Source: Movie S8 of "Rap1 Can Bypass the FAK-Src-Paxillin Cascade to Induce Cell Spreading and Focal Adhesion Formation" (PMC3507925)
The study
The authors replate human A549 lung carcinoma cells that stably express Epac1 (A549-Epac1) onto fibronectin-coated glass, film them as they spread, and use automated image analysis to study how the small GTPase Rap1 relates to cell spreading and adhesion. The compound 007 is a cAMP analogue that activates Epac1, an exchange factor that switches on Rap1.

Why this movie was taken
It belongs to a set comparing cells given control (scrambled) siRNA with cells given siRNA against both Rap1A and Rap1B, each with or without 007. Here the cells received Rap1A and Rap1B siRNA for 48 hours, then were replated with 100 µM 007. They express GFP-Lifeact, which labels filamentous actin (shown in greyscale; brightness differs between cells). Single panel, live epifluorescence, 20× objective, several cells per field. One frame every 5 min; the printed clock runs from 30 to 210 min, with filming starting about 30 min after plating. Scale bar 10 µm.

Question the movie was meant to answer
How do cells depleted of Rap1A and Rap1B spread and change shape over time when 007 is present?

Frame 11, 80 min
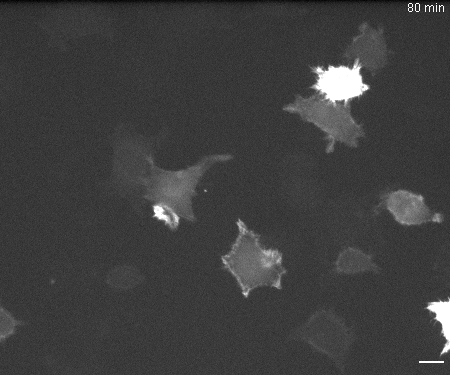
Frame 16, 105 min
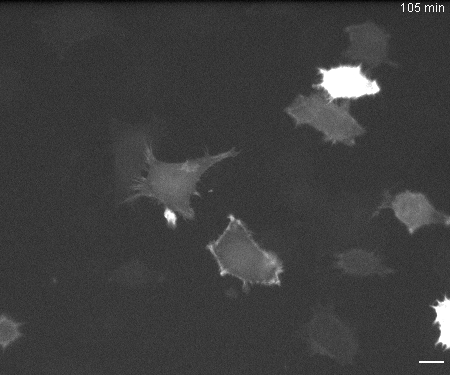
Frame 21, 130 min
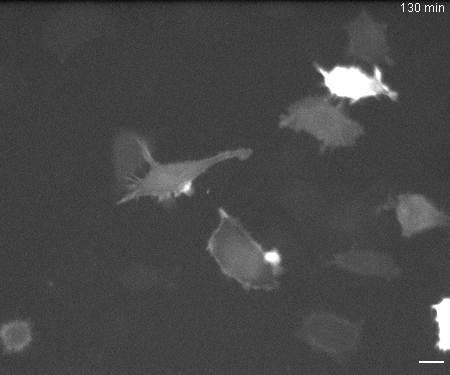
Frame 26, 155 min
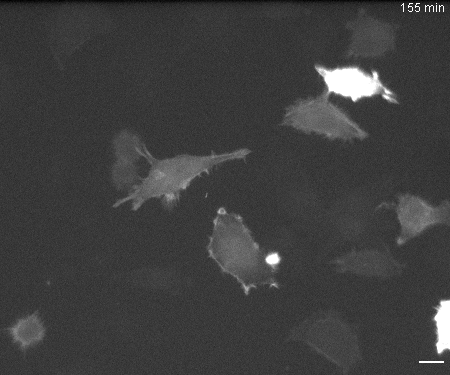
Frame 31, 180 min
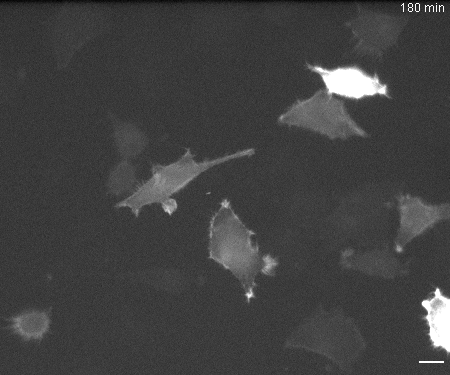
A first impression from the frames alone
Ring, then dense clump, then loss: an ordered actin cycle recurring about every 15–20 min. Seen: F-actin on this flank repeatedly appears as an open ring or loop, then in several cycles condenses or shrinks and is lost. Rings or loops stand out at about 80, 100, 115, 135, 145, 160 and 180–185 min. Ring or loop to compact clump to near-loss is clear at 80-85-90, 100-105-110 and 115-120-125 min. The order and rough rhythm argue against random blebbing. Established: circular ruffles can close into macropinosomes, and A549 cells carry activated KRAS, which promotes macropinocytosis in other work. Inference: these may be repeated macropinocytic cups, so protrusive actin would be going into membrane uptake instead of spreading. Five-minute sampling could alias a faster cycle.

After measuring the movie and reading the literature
One cell-edge spot repeatedly flares with actin
In one spreading lung cancer cell, a small patch of edge built a ring or clump of actin and lost it at least six times in 85 minutes, with no measurable rhythm, and related flares occur in control cells.

Three things the finding needs are missing or came out against it: no rhythm could be shown, the ring-to-clump order holds for only 4 of 7 rings, and uptake of membrane or fluid cannot be tested because there is no tracer.

What is seen is one spreading carcinoma cell, depleted of Rap1A and Rap1B and given 007, whose lower flank repeatedly flares with filamentous actin. Rings or loops appear at frames 11, 15, 18, 22, 24, 27 and 31, clumps at 12, 16, 19 and partly 32, and frames between are nearly empty. From frame 15 to 32 there are six episodes whose main centroids agree within 6 by 11 pixels, about 2 by 4 um. Earlier, a second corner also flared in frames 7-8, 10 and 14, so the place was not unique from the start. Chance co-location was not tested.

Rhythm: peaks come every 10-20 min, mean 13.9; shuffled values give 15.4, with unremarkable regularity (p=0.11). Sampling every 5 min makes uncorrelated flares peak about every 15 min. The spectral test is weak, so a faster, aliased cycle remains possible.

Order: within the finder's window no clump precedes a ring (shuffle p about 0.006 for ring then clump). But labels were mine and not blind, clumps at frames 6 and 9 follow no ring, only 4 of 7 rings measure as hollow, and three frames are partly saturated. At both other sites checked, the neighbouring cell and a scrambled-siRNA cell, clumps were followed by loops.

Controls: recurrent edge flares were detected in 3 of 3 comparable movies, with rings or loops by eye in 2. Flares of this type therefore do not need Rap1 depletion. The detector also found a neighbouring spot with more episodes than this one, and no rate is compared between conditions.

The best account is recurrent ruffling at a local spot. The textured rim and the ribbed fan favour it, but a retracting bleb is not excluded. Mechanism, closure and any cost to spreading are untested.

In the passages and figures read (Figs 1, 2, S1), the source paper plots only spread area for this experiment and does not describe the flares. Rings recurring in one place about every 20 min are already known in RAB35-expressing fibroblasts, and every 5-6 min in other fibroblast work. What is new is one more instance, in one A549-Epac1 cell.

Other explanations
1. Retracting bleb at a weak cortical site (about 25%). For: round outline, brief, ring then clump then loss fits cortex reassembly and contraction. Against: textured rim, ribbed fan beneath, sheet-like counterparts in S7. Five-minute frames cannot exclude it; the needed test is seconds-scale imaging.
2. Macropinocytic cups that close each time (about 10%; overlaps with ruffling). For: condensation after 4 of 7 rings. Against: 2 of 7 rings vanish with no clump; no uptake shown; closed-looking ruffles can collapse unsealed when PI3K is blocked (PMC8355319). Needed test: dextran uptake, not possible here.
3. Artefact of focus, saturation or sampling (about 5% for the flares themselves). It probably explains the apparent 15-20 min rhythm, because uncorrelated values sampled every 5 min peak about every 15 min, and part of the clump solidity.

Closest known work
Nearest: PMC5902610 (opened in passages): in LifeAct-expressing fibroblasts with RAB35, circular dorsal ruffles form repeatedly in the same location, expand and enclose, about every 20 min. Same: repeated actin rings in one place without added growth factor. Differs: fibroblasts, RAB35 expression, 30-s sampling, true oscillation.
PMC4289068 (opened in passages): circular ruffles confined to small regions of fibroblasts re-appear periodically at one position; typical interval 5-6 min, recovery as short as 1 min. It warns that 2.5-min steps are too coarse.
PMC8355319 (opened in passages): ruffles closing into macropinosomes; with PI3K inhibited they look closed but collapse.
PMC4632591 (abstract only): blebs expand and contract and retract once cortex reforms; supports the bleb rival.
Left as new: only the instance, one A549-Epac1 cell during spreading.

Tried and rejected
Rhythm by autocorrelation, spectrum and shuffled peak spacing: none significant, spectral test underpowered. First region of interest picked up the neighbouring cell in many frames after 20 and was replaced by a tighter one. Hollowness score: only 4 of 7 rings hollow, and frame 14's corner flare (0.88) and frame 28 (0.77) also scored hollow. Crude transient detector, most episodes at one spot: 8 in S8 (in the neighbouring cell; 7 at this spot), 7 in S6, 6 in S5, 4 in S7; it also catches tip motion and depends on brightness, so no condition difference is claimed and this spot is not exceptional. One script failed. My earlier wording that the rest of the flank stays quiet was wrong and is withdrawn: a second corner flared in frames 7-8, 10 and 14.

